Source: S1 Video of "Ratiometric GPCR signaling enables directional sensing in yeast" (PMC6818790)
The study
The authors mix budding yeast (Saccharomyces cerevisiae) of the two mating types, a and α, and image polarity proteins and pheromone receptors in live cells to study how cells find and orient towards mating partners.

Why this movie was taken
It is part of the basic description of polarity in mating mixtures. Proliferating, asynchronous MATα cells expressing Bem1-GFP (green) and MATa cells expressing Bem1-tdTomato (magenta) were mixed, mounted on an agarose slab and imaged immediately, at 30°C. Bem1 is a scaffold protein of the Cdc42 polarity site, used as a polarity marker; it also labels the neck at cytokinesis. Left: false-colour maximum projections of spinning-disk confocal stacks (15 planes, 0.5 µm apart). Right: the same movie in inverted greyscale (dark = more signal), with the authors' labels: red dots, budding cells; green dots, G1 α cells; teal dots, G1 a cells; blue ellipses, zygotes (fused a and α cells). One frame every 2 min, 118 min in total; no clock or scale bar is visible in the frames supplied.

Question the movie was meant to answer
Where and when does Bem1 concentrate in cells of each mating type, and how does this relate over time to neighbouring cells and the labelled cell states?

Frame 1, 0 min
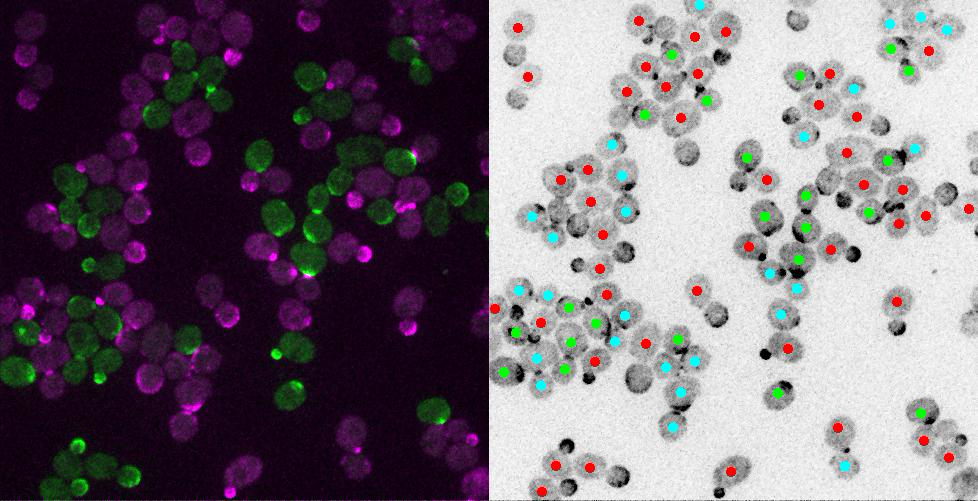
Two haploid yeast mating types are mixed here, each able to bud or mate. α cells secrete α-factor and a cells secrete a-factor, and each type senses the other's pheromone through a G-protein-coupled receptor. From other work, the activated receptor frees Gβγ, which recruits Far1 with the Cdc42 activator Cdc24. Bem1 links Cdc24 to Cdc42 effectors, a positive feedback that gathers Cdc42 into one patch and steers secretion there. The same machinery builds buds, and high CDK activity restrains mating, so cells generally commit to a partner in G1. The movie asks how G1 cells place this patch relative to partners.

At the start the population is asynchronous and no zygotes are marked. Many mothers carry buds: Bem1 fills the smallest buds intensely, while larger buds have weaker, more diffuse signal, as expected when growth spreads from the tip over the bud surface. Many G1 cells of both types already have a cortical patch or crescent. In the central cluster, one α cell has a strong patch against a neighbouring G1 a cell, but another patch lies between two α cells and may be a leftover division site. One frame cannot separate partner-directed patches from incipient bud sites or recent cytokinesis.

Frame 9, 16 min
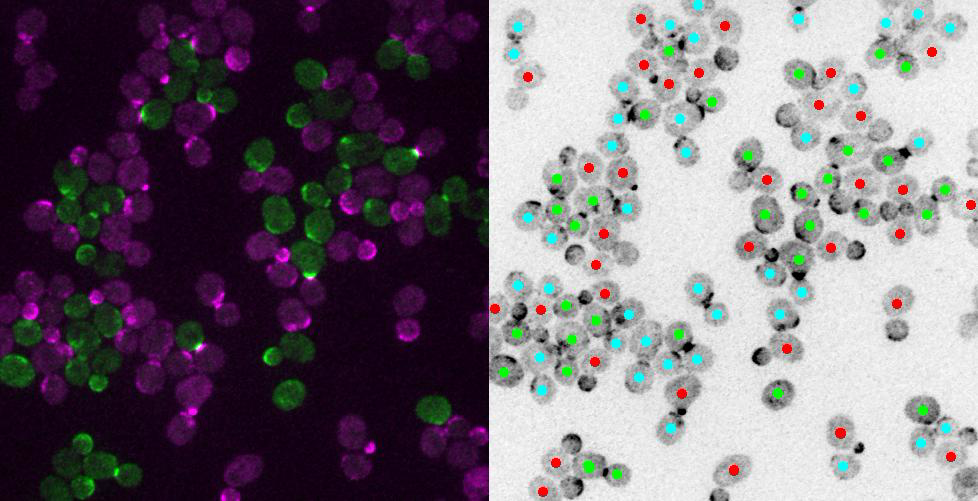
Two programmes now run side by side: some cells finish division and enter G1, while others in G1 either start a bud or keep a patch at a possible partner. In an isolated a pair in the open area, Bem1 fades from the large bud's cortex by 8 min, then appears at the neck at 10 min, when mother and bud are both first scored as G1, and it stays strong there to 16 min. Similar divisions raise the number of G1 cells of both types. From other work, falling CDK activity at mitotic exit moves polarity proteins to the neck and makes cells pheromone-responsive.

Two a cells scored G1 with crescents at 0 min had compact, Bem1-rich buds by 6 min, so those crescents were bud sites. By contrast, a few α–a contacts keep facing Bem1 patches throughout, probably stabilised by mutual pheromone signalling. The patch between two central α cells weakens, supporting a division remnant. No zygote is marked yet.

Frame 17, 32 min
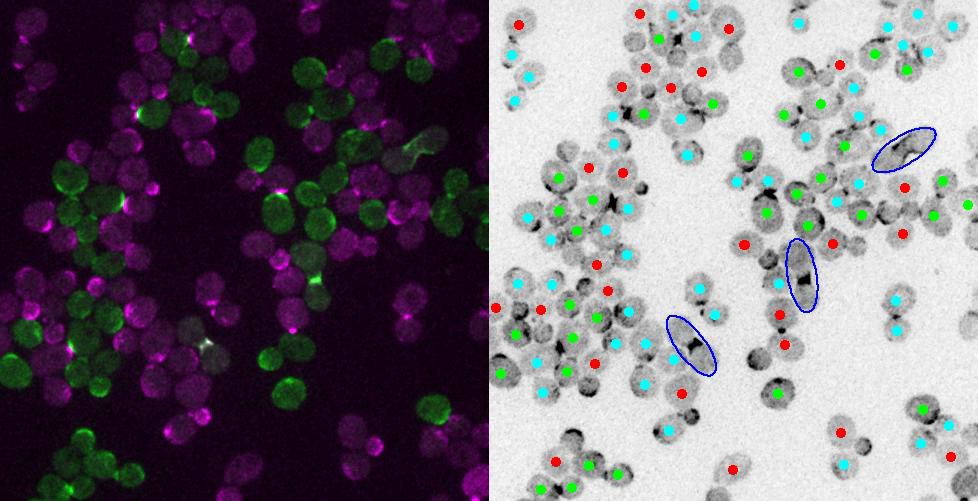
Mating now reaches fusion: three α–a pairs that already held intense facing Bem1 patches at 16 min become zygotes, at 20, 28 and 30 min. Bem1-GFP and Bem1-tdTomato cytoplasmic signals then appear, diluted, on both sides of each pair, showing that the wall and membranes between them have opened. From other work, a stable polarity site concentrates the secretion that remodels the wall there. Bem1-GFP stays intense at every junction, but in two of the three pairs junctional Bem1-tdTomato falls to about half or less within 2 min of fusion, so the a cell's pool is probably diluted or exchanged faster. In the oldest zygote Bem1 spreads from a compact block into streaks along the neck, probably as the opening widens.

Elsewhere G1 cells still search. A budded a cell in the centre divides by 22 min; the adjacent α cell's patch is off to one side at 24 min, but by 30 min strong Bem1 marks its contact with one newborn a cell. A second central α cell loses its patch by 20–22 min and builds a weaker one on the opposite side by 24–32 min, so this site disassembles and reforms. From other work, such an indecisive phase precedes commitment to a partner [PMC9027094]. Other a cells keep dividing or budding, so commitment remains asynchronous.

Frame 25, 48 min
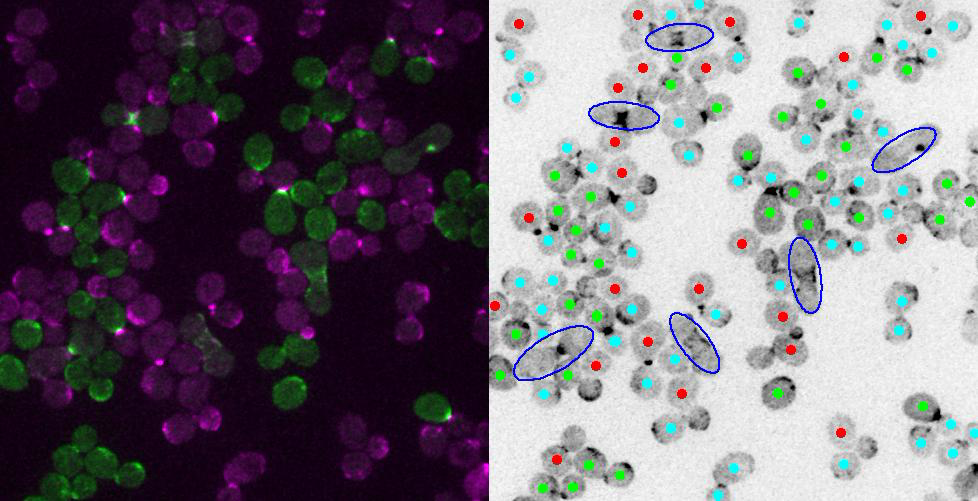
Mating now spreads through the population while the earliest zygotes move on to a new polarity programme. Three more α–a pairs fuse, scored at 42, 44 and 48 min. Each had strong Bem1 at its contact before cytoplasmic mixing, which further supports a stable shared site preceding fusion. In the older zygotes, Bem1 at the junction breaks into streaks and fades as the neck widens, so the fusion-directed polarity complex is probably being dismantled once its work is done.

In the oldest zygote, a compact Bem1 patch appears at one side of the neck region by 46–48 min, after the junctional signal had faded. It probably marks the first diploid bud site, though no bud is visible yet.

One central α cell keeps its patch against the newborn a cell without fusing. A nearby α cell has no lasting site: weak Bem1 spots change place between frames at 34–48 min, as in a search that has not found a stable partner. By contrast, one a cell of an isolated pair is scored as budding from 40 min, with a compact Bem1 spot beside the old division site, so G1 cells without a partner can re-enter division.

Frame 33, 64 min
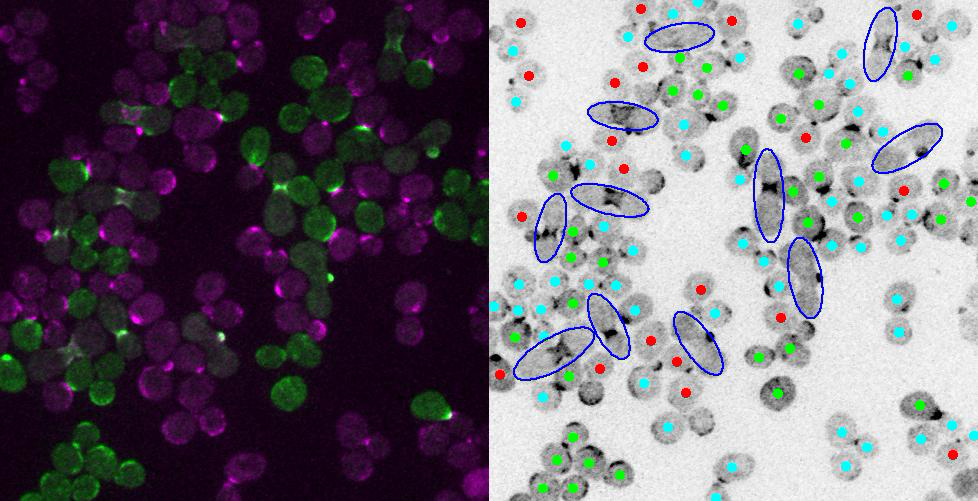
The first fusion cohort now moves into diploid growth while a second wave of pairs fuses. In the oldest zygote, the compact patch beside the neck has become a small Bem1-rich bud, confirming it as a bud site. The two zygotes scored at 28 and 30 min follow, each gaining one lateral patch near the neck, at about 54–56 and 58 min; these too become small bright protrusions. In the first of them the junction had almost cleared, whereas in the second a streak remained on the same side until the patch formed, so carry-over from the fusion site is possible there. Fusion to new bud site thus takes 26–28 min, probably reflecting loss of pheromone signalling and renewed G1 CDK activity.

Five more pairs fuse, two at 56 min and three by 62 min. Among them is the central α cell, whose patch stayed at the same a cell for about 30 min, consistent with a long stable phase before fusion. The nearby α cell, with shifting spots until about 56 min, gathers strong Bem1 at one a-cell contact from 58–60 min, as if search has given way to commitment.

Divisions continue: an a mother and bud gain neck Bem1 and are scored G1 by 56 min, and several budded α cells, including the last of the all-α cluster, finish by 52 min, leaving hardly any α cell budding.

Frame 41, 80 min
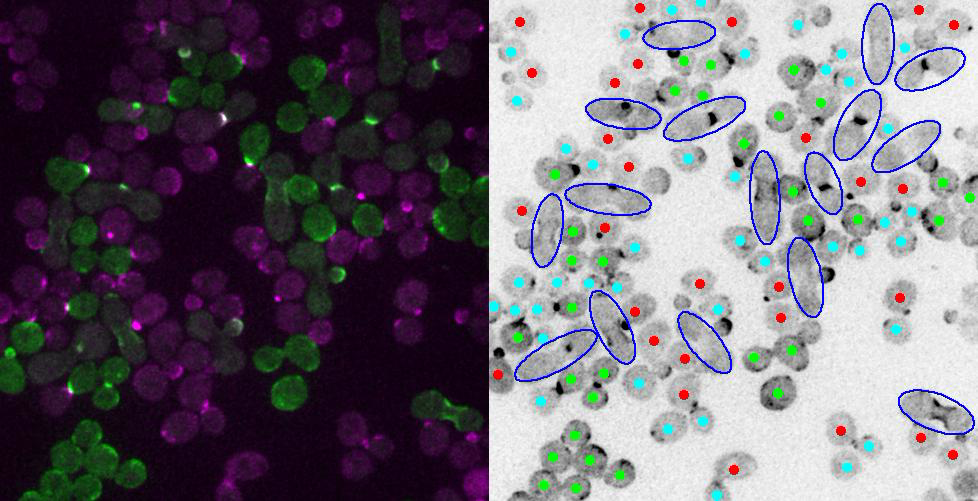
Mating and diploid budding now overlap: five more α–a pairs fuse while older zygotes choose bud sites. One pair is scored at 66 min, two at 78 min and two at 80 min. Four already had strong Bem1 at their contacts at 64 min; the fifth strengthens its contact patch later, so the pre-fusion phase probably varies in length.

In the central zygote, the compact junctional block separates into bands and fades. In older zygotes, Bem1 gathers again into single compact sites near the neck: one appears at about 66 min and becomes a small bud, and three more follow from about 74 to 80 min. The first diploid buds enlarge with Bem1 still on their cortex, consistent with polarized growth.

The two mating types now diverge. About ten a cells are newly scored as budding between 66 and 80 min, raising budded a cells from 18 to 27, some with a compact Bem1 spot that grows into a bud. No G1 α cell starts a bud: an α mother and bud divide and are scored G1 by 74 min, and the all-α cluster stays in G1 with weak patches, possibly held there by distant a-factor.

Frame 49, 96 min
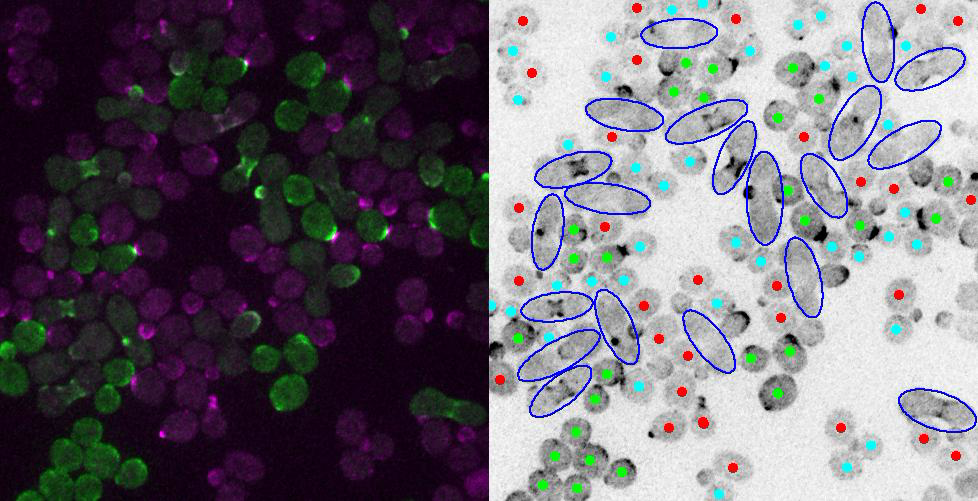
Fusion slows to four new pairs while the diploids move steadily into bud formation. The pairs are scored at 82, 86 (two) and 88 min, and all had strong Bem1 at the α–a contact at 80 min. In these and slightly older zygotes, the compact junctional Bem1 opens into X-shaped streaks within minutes, then thins, as expected if it is carried apart on the edges of a widening neck.

The central zygote's bands are nearly gone by 82 min. A single compact patch appears in the neck region at 84–86 min and becomes a small lateral bud by 94–96 min, 24–26 min after fusion to bud-site patch. This reassembly after clearance suggests a new polarity site rather than a leftover fusion site. Four other zygotes also gain a compact patch, at 84, 92, 94–96 and 96 min, the last only 18 min after fusion and before its junction had fully cleared. Earlier sites become growing buds; one turns from spot to ring as its bud grows toward the viewer.

The central α cell's contact patch, broad and weaker until 88 min, becomes compact and intense from about 90 min against the same a cell. By contrast, both a cells of a pair lacking α contact start Bem1-rich buds.

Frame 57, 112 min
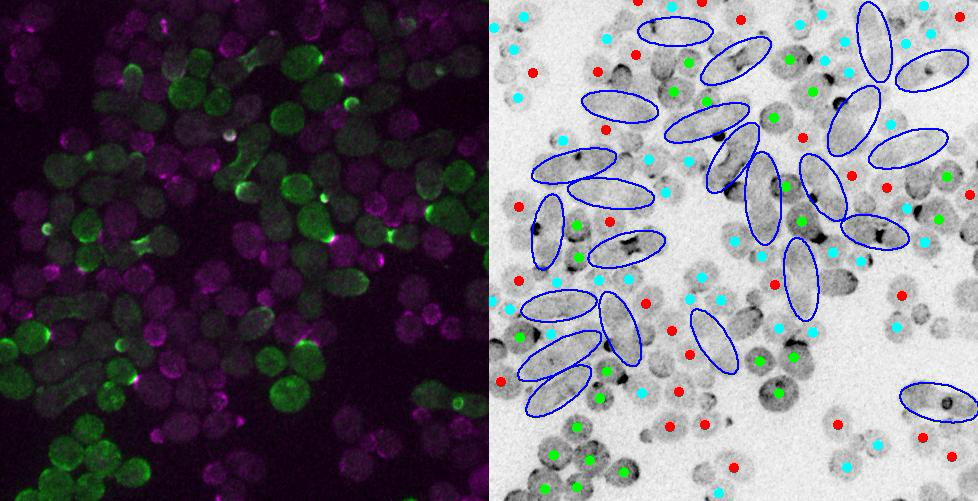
Fusion continues more slowly while most existing zygotes now invest in diploid buds. Three more α–a pairs fuse, at 100, 104 and 108 min. Each already held strong Bem1 at its contact at 96 min, and afterwards the junctional block opens into streaks, X-shaped in the first two. A neighbouring central α cell keeps intense Bem1 against the a cell it has faced since about 58 min without fusing, so the pre-fusion phase again varies.

In the zygote with a thin junctional streak at 96 min, Bem1 condenses into one lateral patch by 102–104 min and a small bud by 110–112 min. Some carry-over from the fusion site cannot be excluded here, unlike the central zygote. Other zygotes gain patches at about 98, 102, 106 and 110 min, and several become buds. One turns from spot to ring, probably a bud growing toward the viewer with Bem1 on its cortex. The central zygote's bud enlarges, its Bem1 spreading from a compact cap into a weaker crescent.

Two budded a cells beneath the central zygotes divide, at 108 and 112 min, replenishing G1 partners. The all-α cluster remains in G1.

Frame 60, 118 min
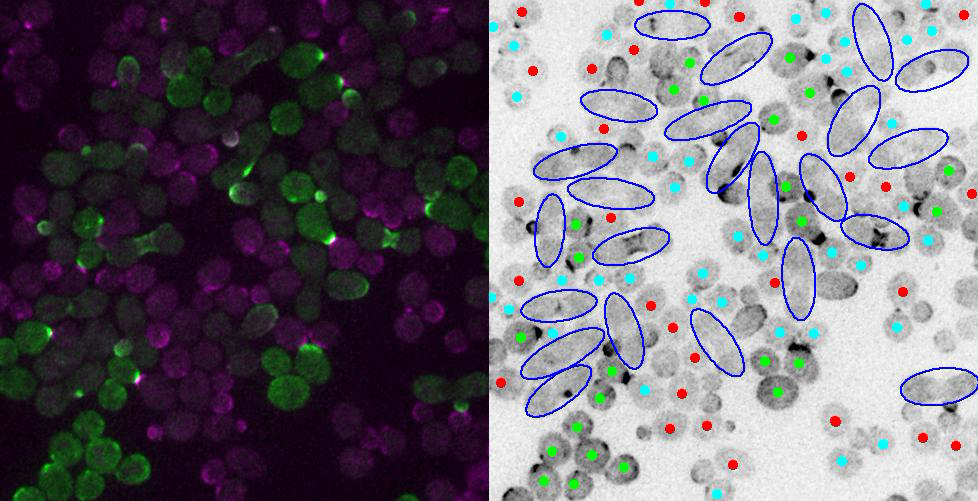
No new zygote is marked in these last 6 min, while existing zygotes continue their shift from mating to diploid budding. The zygote beside the central one gathers its thin junctional Bem1 into a compact patch on one side by 116–118 min, and a lower-left zygote that had cleared its junction gains a small patch over the same minutes. Both are probably new bud sites. A third cleared zygote shows a spot at 116 min that is weaker by 118 min. The ring noted earlier was indeed a bud: as that zygote rolls, the bud appears in profile beside the neck at 118 min. Several older buds enlarge as their Bem1 becomes more diffuse.

Among unmated cells, the central α cell still holds intense Bem1 against its a partner. Another α cell facing two newly divided a cells keeps a broad, shape-changing patch, perhaps because neither partner dominates; from other work, polarity sites that meet are less likely to commit when a cell touches several partners [PMC9027094]. Its larger α neighbour, without obvious a contact, shows weak patches that change place every 2 min, consistent with exploratory polarity that pheromone has not stabilised. One peripheral a cell is scored budding from 114 min, so cells without a zygote fate still re-enter division.

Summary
Pheromone from each mating type is known to recruit Cdc42 polarity machinery, including Bem1, in its partner, directing secretion and wall remodelling; the same machinery builds buds. At 0 min the population was asynchronous: Bem1 filled small buds and marked patches in many G1 cells. Dividing cells moved Bem1 from bud cortex to neck (about 10 min in one a pair), supplying G1 partners. Some G1 cells showed patches that vanished, reformed elsewhere and then settled at one contact. At α–a contacts Bem1 became intense, then cytoplasmic signals mixed as pairs fused. Three zygotes were marked by 32 min, eleven by 64, twenty by 96 and twenty-three by 108, with none added by 118. After fusion, junctional Bem1 opened into streaks and dispersed as necks widened. All twenty zygotes fused by 88 min then formed a compact patch near the neck, 18–34 min after fusion (typically about 27); most of these patches became Bem1-rich diploid buds within the movie. Meanwhile many unmated a cells kept budding.

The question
Bem1 concentrates at small buds, division necks, G1 cortical patches, α–a contacts, fusion junctions and zygote bud sites. All twenty-three fusions followed at least about 16 min of strong Bem1 at that contact; the first central α cell to fuse held its patch for about 30 min. Before such stable contact, patches can be mobile: a second central α cell lost its patch at 20–22 min, rebuilt it on the opposite side, showed shifting spots at 34–56 min, and held one a-cell contact from 58 min to the end. An α cell without a contact had weaker, shifting patches for much of the movie. This fits the indecisive phase and later commitment described in other work [PMC9027094]. The movie therefore answers where and when clearly, but the relation to neighbours only partly. It shows correlation: pheromone and Cdc42 activity are not measured, crowding obscures contacts, and 2 min frames may miss fast patch movement.

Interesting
1. Unfused α cells nearly all stay in G1 by 64–118 min, including the all-α cluster and an isolated cell marked G1 throughout; at 118 min only two α cells are scored budded, against about 27 a cells. Excess a cells may supply ample a-factor while their protease Bar1 destroys α-factor, which is known to scale the a-cell response to the mating-type ratio [PMC5007329]. The asymmetry is clear, the cause uncertain. Test: vary mating-type ratios, delete *BAR1* or remove a-factor.

2. Diploid buds commonly emerge beside the zygote neck. In about half the zygotes junctional Bem1 had fallen close to the cytoplasmic level first; in others a residue remained, so carry-over is possible. A landmark left at the neck, or its curvature, could guide the new site. Position is moderately certain; mechanism is a guess. Test: image septins and bud-site landmarks with Bem1, and delete *RSR1*.

3. Contact patches last for different times before fusion; one central α cell faced the same a cell from about 58 to 118 min without fusing, with a broad, weaker patch until 88 min and a compact, intense one from about 90 min. Partner readiness or wall remodelling may limit fusion. Confidence is moderate, because the movie ends first. Test: image Fus1, Fus2 and a Cdc42 reporter in both partners.

